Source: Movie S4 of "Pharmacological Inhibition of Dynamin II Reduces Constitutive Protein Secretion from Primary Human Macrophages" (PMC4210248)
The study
The authors treat primary human monocyte-derived macrophages with drugs that inhibit dynamin, a GTPase involved in membrane fission, and examine the release of apolipoprotein E (apoE), a protein these cells secrete constitutively, and its transport inside the cell.

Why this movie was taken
It is the treated half of a before-and-after pair. A macrophage transiently transfected with apoE-GFP was first filmed untreated (Movie S3). The same cell was then exposed to 30 µM Dynole-34-2, an inhibitor of dynamin GTPase activity, and filmed again after 15–30 min in the drug. The single greyscale panel shows apoE-GFP fluorescence; the authors track GFP-positive spots as apoE-containing vesicles. Live confocal imaging (Zeiss LSM 780, 63x water-immersion lens, heated stage with CO2 control); 100 frames. The paper gives about 3–5 min of imaging per recording; the frame interval is not stated, and no clock or scale bar is seen in the frames supplied.

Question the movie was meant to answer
How do apoE-GFP-containing vesicles behave in a macrophage exposed to Dynole-34-2?

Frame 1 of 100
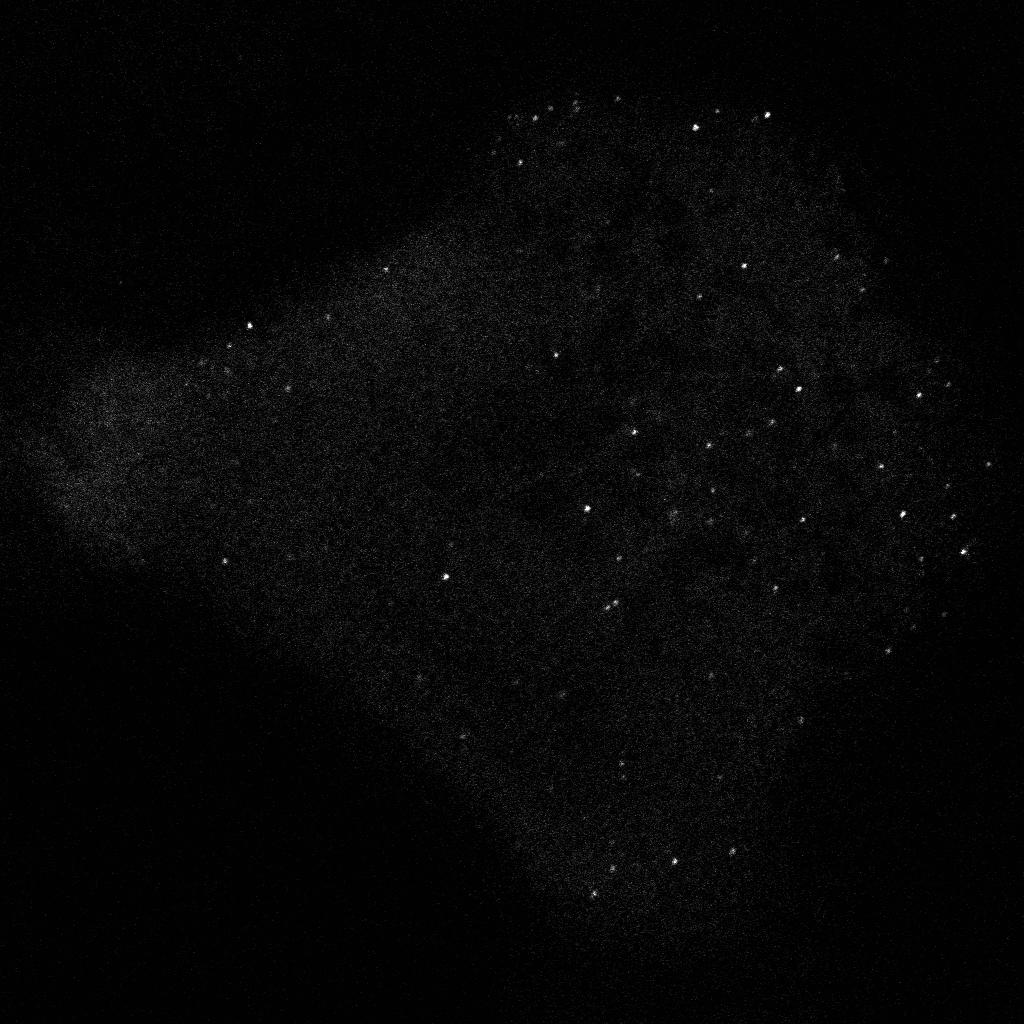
This human macrophage is making apoE, a lipid-carrying protein that it secretes constitutively. ApoE-GFP normally enters the ER, passes through the Golgi and leaves in small membrane carriers. In other cells, kinesin and dynein haul such carriers along microtubules, with pauses and reversals, before they fuse with the plasma membrane. Dynamin assembles around the necks of budding membranes, and its GTPase activity drives fission; its best-known role is in endocytosis, with further roles reported at the trans-Golgi network. Dynole-34-2 blocks that activity, so the movie asks whether carriers that already exist still travel. Macrophages can also take apoE back up, so some spots could be endocytic.

After 15–30 minutes in drug, the cell still holds dozens of separate apoE-GFP spots, so inhibition has not emptied it of labelled vesicles. They are scattered through its broad body and along its margins, several right at the edge, while the tapered end has few. Their unequal brightness probably reflects differing cargo load or depth in the optical section. The faint haze filling the cell may be ER-held apoE-GFP, out-of-focus signal or autofluorescence. No compact Golgi stands out, perhaps because it lies outside this plane. One frame cannot show whether any vesicle is moving.

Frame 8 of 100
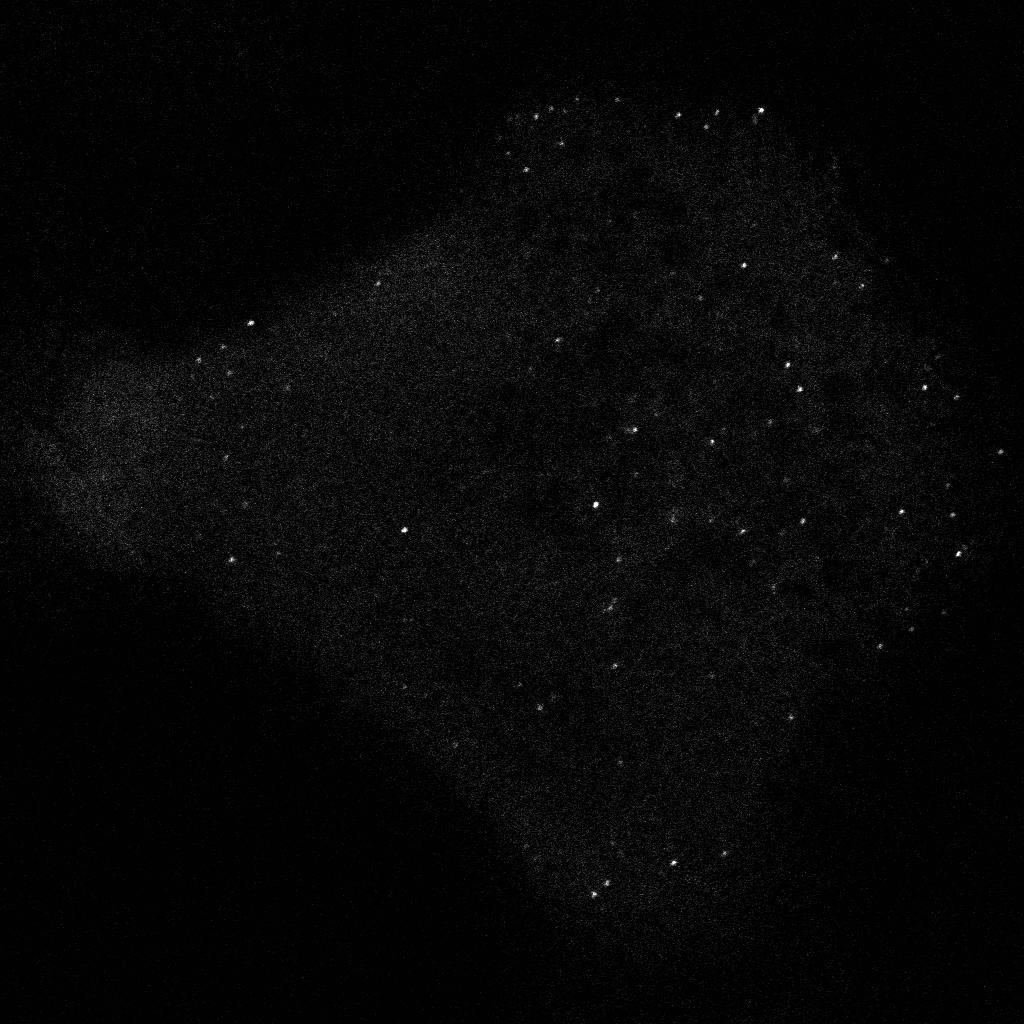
Carrier transport is not abolished in this cell, but it is uneven: most apoE-GFP vesicles jiggle close to where they were, while a few travel. At 3–5 min per recording, this stretch lasts roughly 13–21 s. One bright vesicle in the central body moves toward the tapered end, stalls, then sets off again, with its longest step last. Such run-and-pause movement suggests motor hauling along microtubules, although no tracks are labelled. A second vesicle in the upper body drifts away and then comes partway back, which could be a motor reversal or loose tethering. The nearly stationary ones may be docked, caged by cytoskeleton or between runs.

Near the upper margin, one bright spot resolves into two that separate. This could be fission, but two overlapping vesicles parting fits equally well, so it does not show that dynamin still works. Whether movement is reduced requires comparison with the untreated recording.

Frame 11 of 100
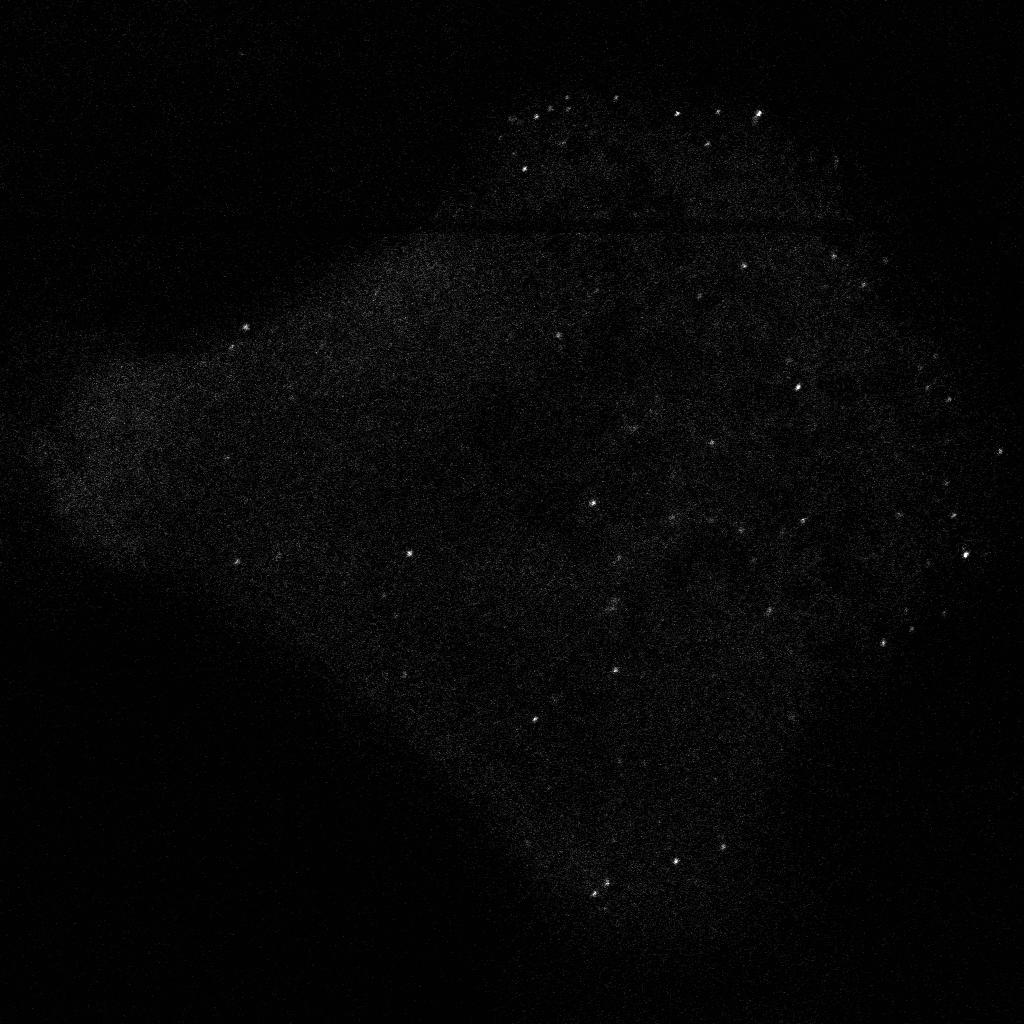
Vesicle transport stays bidirectional in the drugged cell. A bright apoE-GFP vesicle in the body, probably the runner from the earlier interval, edges on toward the tapered end, then turns and makes its longest step back into the body. A switch between opposing motors would explain this, though drift of loosely tethered cytoskeleton could contribute. At the upper margin, one vesicle moves inward over two frames and then stops, while its neighbour stays at the edge. This vesicle is not simply heading for release; it could be endocytic or a secretory carrier reversing. Most others, including the bright one at the cell centre, still only jiggle.

Many spots fade together at the last frame, especially around the tapered neck, while several along the upper margin stay bright. Because the fading coincides with a dark scan line, a brief focus or scan disturbance is likelier than synchronised secretion, so these losses cannot be counted as fusion.

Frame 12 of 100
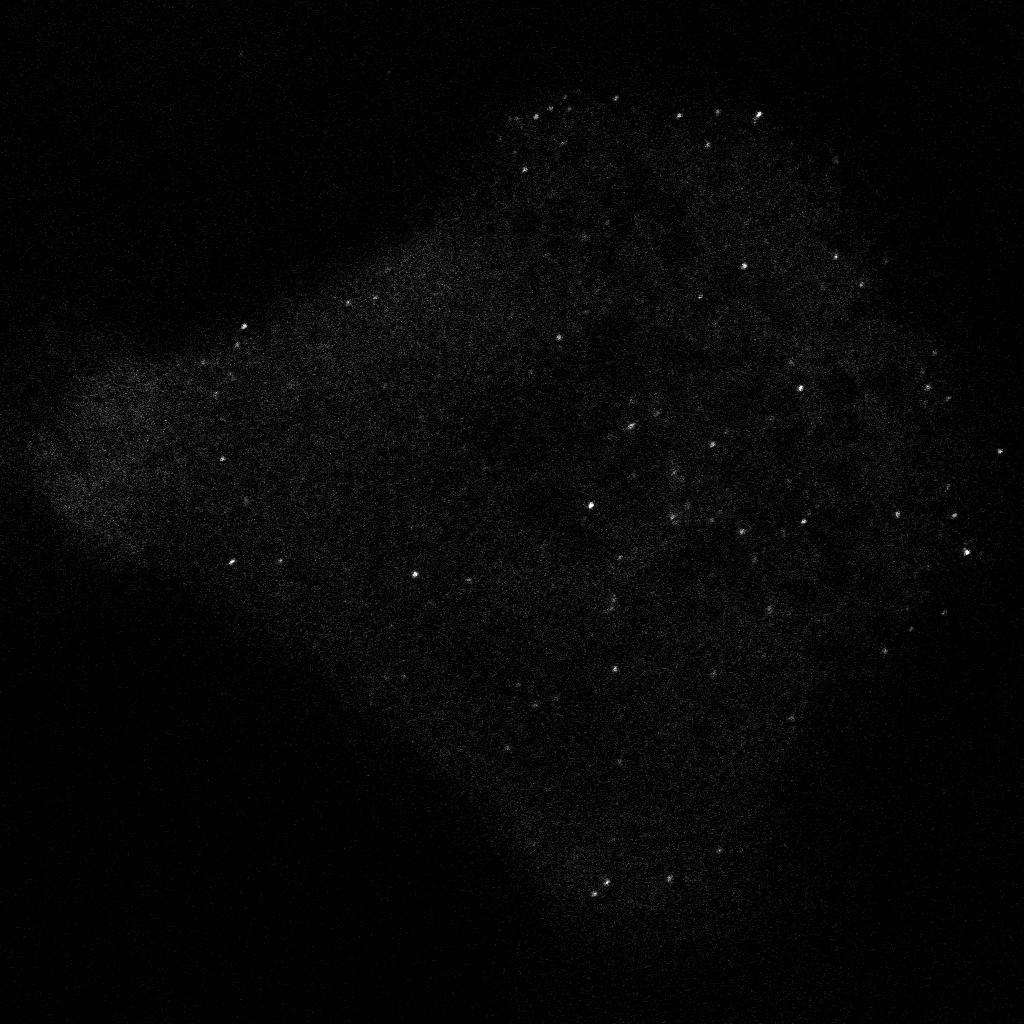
Vesicles that faded around the tapered neck at the last frame are visible again, most within a few vesicle-widths of their earlier or dimmer positions, and the dark scan line is gone. This supports a brief focus or scan disturbance: the macrophage had not released that apoE-GFP, and rapid secretion followed by refilling at the same places is implausible. Some faint spots may still be new arrivals in the optical section.

Transport remains selective. Between the neck and the cell centre, one bright vesicle, possibly the earlier runner, shifts clearly toward the lower margin, while the bright vesicle at the cell centre barely moves. Near the lower margin, another vesicle moves outward and dims as its two close neighbours hold position. Such different behaviour in one cell argues against whole-cell drift and fits individual motor-driven steps, although one interval cannot exclude loose tethering. The dimming probably reflects a change in depth; without a spreading flash, it is not evidence of fusion.

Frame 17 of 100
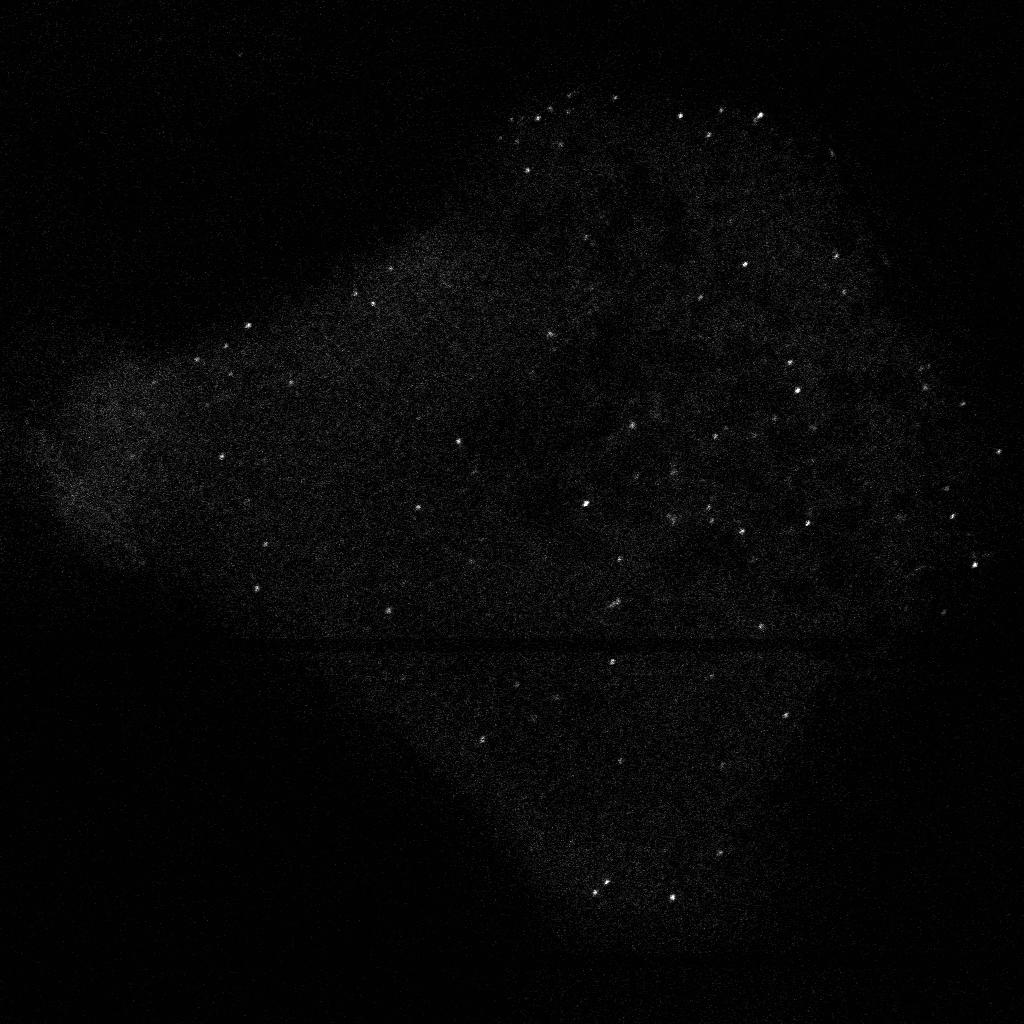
ApoE carriers in the drugged macrophage still move along separate, even opposing, paths. Along the lower edge of the neck, a bright vesicle shifts steadily toward the body, while its dimmer neighbour moves inward and slightly back toward the tapered end before pausing. Whole-cell drift cannot explain opposite motion so close together, so motors acting on individual vesicles are probable. The likely runner continues toward the lower margin but dims, slows and nearly stalls. The cell-centre vesicle again barely moves.

The vesicle that dimmed near the lower margin has stepped outward, stopped and brightened. It had therefore not fused; a depth change suits its fluctuation. Two brighter spots, one between the neck and centre and one in the right-hand body, sit where faint ones were visible, so they probably rose into the optical section rather than budded there. The dark scan line has returned across the lower body, so a spot missing beside it is not evidence of secretion.

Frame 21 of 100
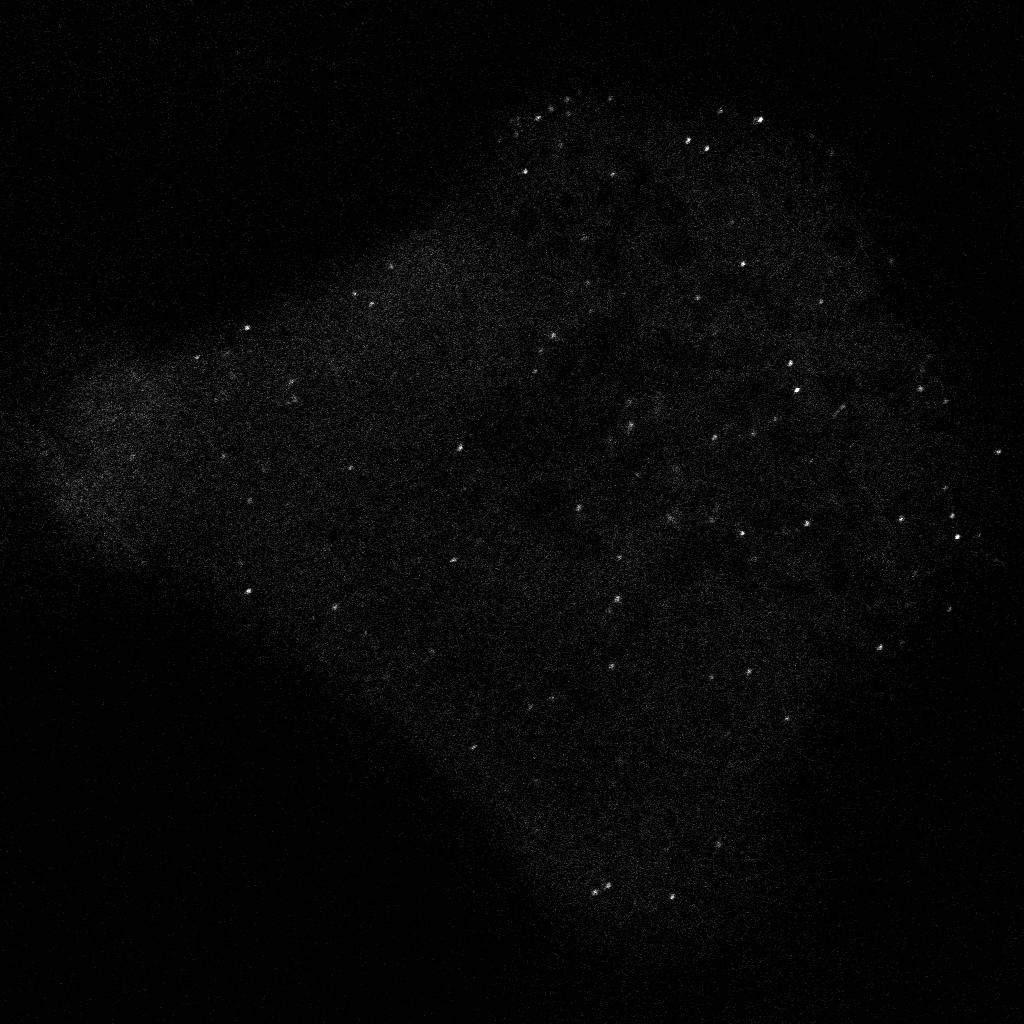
ApoE carriers in the drugged macrophage still make sustained runs, so the transport machinery is working on at least some vesicles 15–30 minutes into dynamin inhibition. Between the neck and the cell centre, one vesicle travels steadily toward the tapered end, and another follows the lower margin the same way, with its longest step last. Meanwhile, a vesicle in the lower right body runs toward the lower end and then nearly stops. Such persistent, divergent paths fit motor hauling along microtubules better than diffusion or whole-cell drift.

Traffic at the periphery also goes inward. At the upper margin, one vesicle leaves the rim and stops close to a neighbour that has itself edged inward. A bright right-margin vesicle steps along and slightly inward, then pauses. Reaching the edge therefore does not commit a vesicle to release, though some may be endocytic.

The cell-centre vesicle dims abruptly after long immobility but remains visible, slightly displaced, so it probably shifted in depth rather than releasing its cargo.

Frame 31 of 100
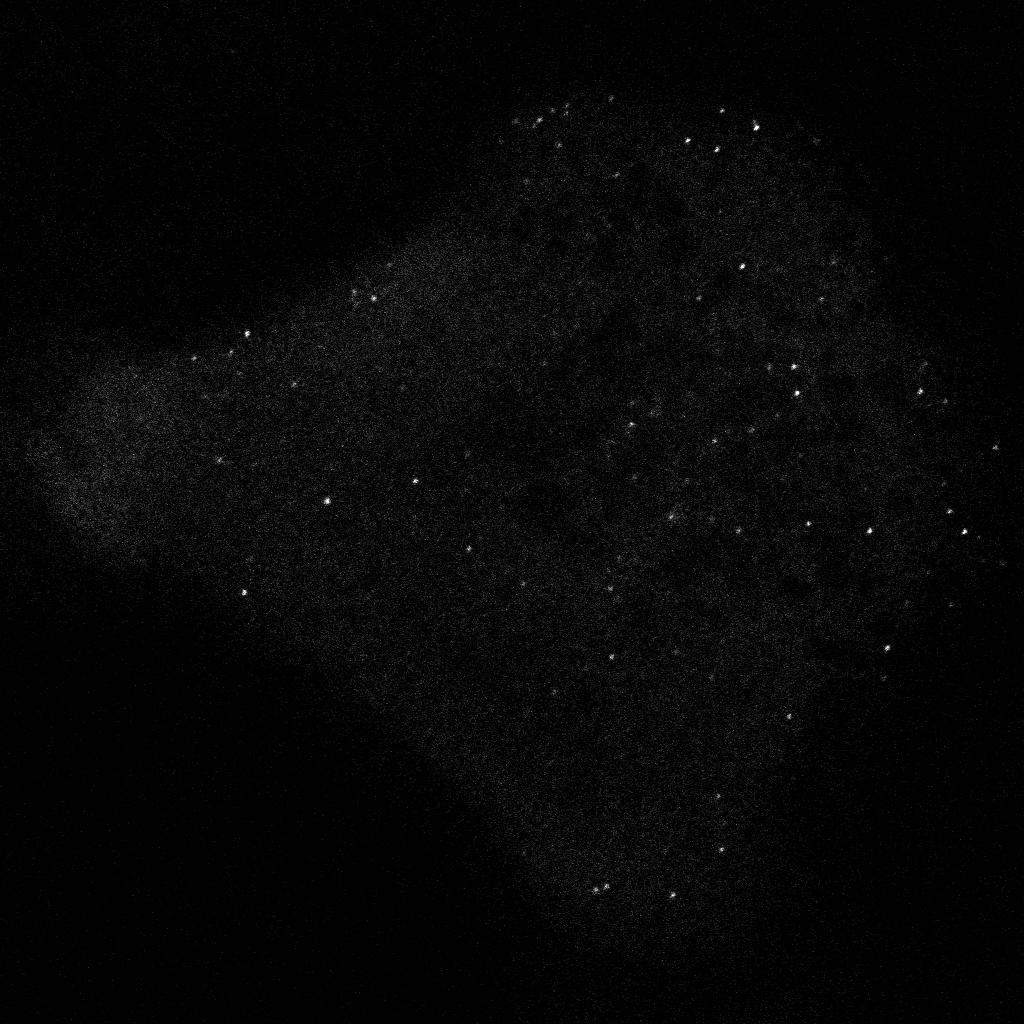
ApoE carriers in the drugged macrophage still turn and change speed in mid-journey, behaviour that simple diffusion would rarely produce. The vesicle following the lower margin probably makes the clearest trip: it continues toward the tapered end, swings into the cell interior, slows, then moves back toward the tapered end. It dims briefly along the way, so its identity is inferred. It may be switching microtubules or motors, while a bright vesicle at the lower edge of the neck barely moves.

Between the neck and the cell centre, a bright vesicle that had been nearly still runs obliquely toward the tapered end and lower margin, leaving a faint spot behind. Fission is possible, but two overlapping vesicles parting is equally consistent. A right-hand-body vesicle waits, steps inward, then stops, fitting intermittent motor engagement.

The cell-centre vesicle is lost from view. Already dimmed, it drifts slightly toward the tapered end for a few frames, then disappears by frame 25 and does not return in this stretch. Its surroundings do not brighten, so nothing shows that its cargo was released; departure from the optical section explains it as well.

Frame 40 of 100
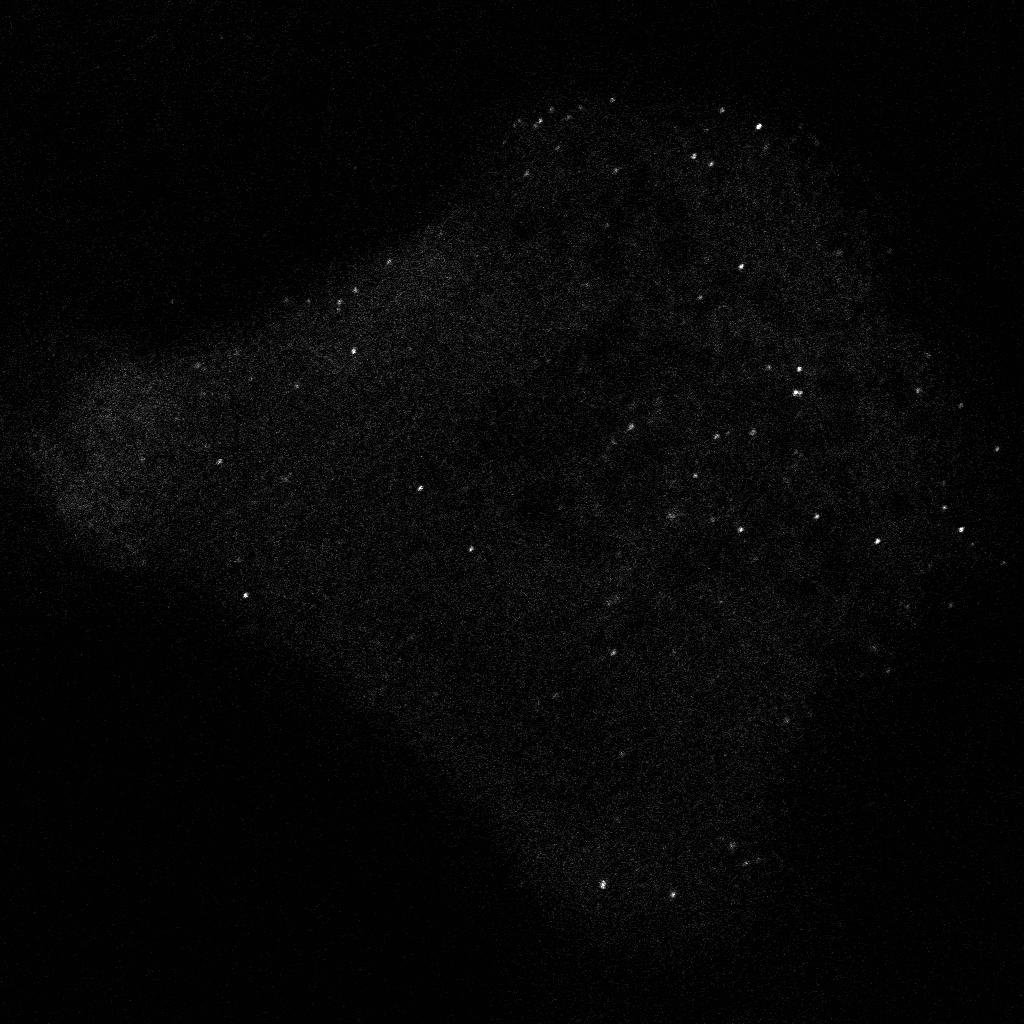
A carrier parked at the margin can still leave it at speed in the drugged macrophage. The bright apoE-GFP vesicle that had sat at the upper edge of the neck slips inward, then appears to run along the inside of that margin, away from the tapered end. It covers about an eighth of the cell's length in four frames, reaches a small cluster, and makes another long step into the cell. The equal brightness from frame to frame supports one vesicle, although its identity is inferred across large steps. Such a directed run fits a microtubule motor, and shows again that arrival at the edge does not commit a vesicle to release.

The vesicle last seen moving toward the tapered end continues that way, bends toward the upper side, slows and stalls, then fades almost in place. It probably left the optical section; without a spreading flash, secretion is unproven. Nearby vesicles, including the one at the lower edge of the neck, barely move, so this is not whole-cell drift. Along the upper margin, two neighbours step inward one after the other, with pauses.

Near the lower end, two close vesicles become one brighter, elongated spot. They may have overlapped, docked or fused, but the resolution cannot separate these.

